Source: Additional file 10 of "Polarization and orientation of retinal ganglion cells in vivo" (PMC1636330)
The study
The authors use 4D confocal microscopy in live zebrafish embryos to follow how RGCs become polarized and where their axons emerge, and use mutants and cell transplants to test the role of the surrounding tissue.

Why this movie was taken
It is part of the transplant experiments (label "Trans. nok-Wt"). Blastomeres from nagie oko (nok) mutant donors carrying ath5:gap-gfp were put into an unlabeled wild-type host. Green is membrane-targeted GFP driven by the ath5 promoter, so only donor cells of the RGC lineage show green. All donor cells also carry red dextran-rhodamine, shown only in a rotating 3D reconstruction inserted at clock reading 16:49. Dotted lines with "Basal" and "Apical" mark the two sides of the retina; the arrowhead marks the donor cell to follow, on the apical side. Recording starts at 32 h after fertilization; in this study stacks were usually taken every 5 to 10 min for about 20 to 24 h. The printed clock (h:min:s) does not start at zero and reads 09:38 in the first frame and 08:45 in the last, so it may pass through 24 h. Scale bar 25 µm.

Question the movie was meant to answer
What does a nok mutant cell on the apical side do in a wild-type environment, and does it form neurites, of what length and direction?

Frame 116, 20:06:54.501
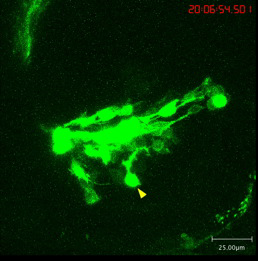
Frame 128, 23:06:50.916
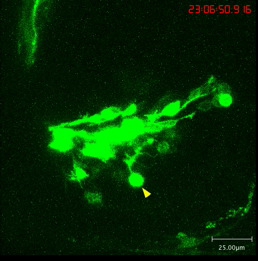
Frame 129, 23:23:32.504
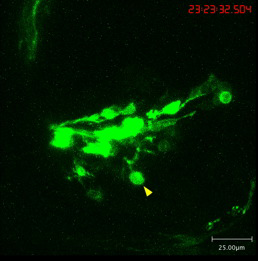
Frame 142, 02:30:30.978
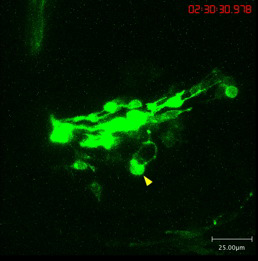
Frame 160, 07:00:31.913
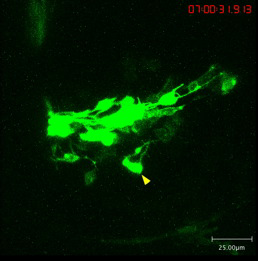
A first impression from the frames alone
The neurite curls back and nearly closes a ring, with a further branch inside it. Seen: from about 23:53 a distal branch hooks toward the soma. The outline is nearly closed by 00:45, at 01:30 a shorter branch crosses inside it, and at 02:30 a curved arm reaches the soma. New length therefore goes into a return path rather than outward. Known: neurites of one cell usually avoid each other. Inference: the cell may be wrapping an unlabelled or dim neighbouring soma like a basket, failing at self-avoidance, or growing round an obstacle. The inner branch fits a cage around a rounded object better than a flat loop. Overlap in depth is the main alternative.

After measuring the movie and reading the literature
A misplaced neuron's branch loops back onto itself
In one mutant retinal neuron stuck on the wrong side of a normal fish retina, a growing process bent back to its own cell body and outlined a cell-sized ring for about eight hours; the authors already say this process turns back to its cell.

What cannot be tested comes first. Every frame is a maximum projection, so neither contact between the arms nor a cell inside the ring can be shown. There is no movie of misplaced wild-type cells to compare.

What is seen concerns one cell. A nok mutant retinal ganglion cell on the apical side of a wild-type retina sends out a side arm at frame 129. The arm bends down by 130 and forms a C facing its own soma by 131. It nearly closes at 135, looks gapped by eye at 136-138, and meets the soma in projection from 139-140. A threshold test finds an enclosed hole in 26 of 28 later frames at its most lenient, but in 18 of 28 at its strictest. It also calls 137-138 closed, against my eye. The space is at most about 11 x 8 µm, near one cell, and narrows to a slit by the end. A brightness step at frame 129 did not make the ring, since growth continues after it. The 'inner branch' is clear in one frame and is mainly the arm's own tip.

Why the arm returns is untested. Growth round a neighbouring cell is plausible. The same cell makes two earlier partial C-shapes, and a dim body lies beside the neurite in frames 116-121. The ring interior is brighter than outside in 6 of 7 measurable frames. Against this, frame 141 shows no difference, most of those frames offer few pixels, blur was not modelled, and the dim body is hours earlier. Plain wandering of a neurite without a lamina to grow on remains a strong rival. Self-avoidance failure has no direct support.

One of five other movies shows something similar: in a nok morphant, a short-lived hoop where two cells overlap and a process arching onto its own axon. None shows a comparable lasting ring, though four were only sampled.

The source paper already reports the core event. The Figure 10e legend says this neurite turns back to its cell and cites this movie. Figure 7c shows a looping nok axon, and the Figure 8b legend describes a has neurite turning back. PMC3087191 supplies the likely setting, unstable neurites without Laminin. What is left is the ring's size and duration in one cell. My thought that folding hides a long neurite does not hold in projection: about 26 µm is under the three-cell-diameter limit.

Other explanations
1. Overlap in depth without touching. For: maximum projection, no z-stack. Against: the outline persists as it moves and narrows with the soma (hole in 26 of 28 frames). 0.2 for the ring as a whole; true membrane contact remains unknown.
2. Undirected wandering of a Stage 2-like neurite with no object inside. For: later narrowing; frame 141 interior equals outside; other short neurites come and go in this cell. Against: cell-sized, smooth outline. 0.3.
3. Failed self-avoidance. For: one cell's processes stay together for hours. Against: no contact or molecular evidence. Untested. 0.1.
4. Outline of another dim donor cell. Against: it grows from a moving tip and is gapped first (frames 129-135). 0.07.
5. Phagocytic cup. Against: no debris or death marker. 0.05.
6. Display step at 129 as sole cause: excluded by later growth.
These are not all mutually exclusive.

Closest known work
PMC1636330 (opened; the source) is nearest: the same cell and the same turn-back in the Figure 10e legend, a looping nok axon in 7c, and a has neurite turning back in 8b. Left as new: only the size, near-closure and roughly 8 h duration of the ring in 1 cell.
PMC3087191 (passages opened): RGCs without Laminin alpha1 extend and retract transient neurites in a Stage 2 phase. Same kind of cause; no returning ring in the passages read.
PMC4548410 and PMC2959082 (abstracts only): self-avoidance in other cell types; background leads, not tests.

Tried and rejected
Ring made by the splice: rejected. Inner branch as a cage: rejected, clear in 1 frame and mainly the arm's own tip. Interior brightness as proof of a cell: not accepted, frame 141 goes against it and blur was not modelled. Hidden long neurite: about 26 µm without the soma side, under the limit. Red 3D view: not usable, about 7 h before the ring. Title and abstract searches found no direct match.

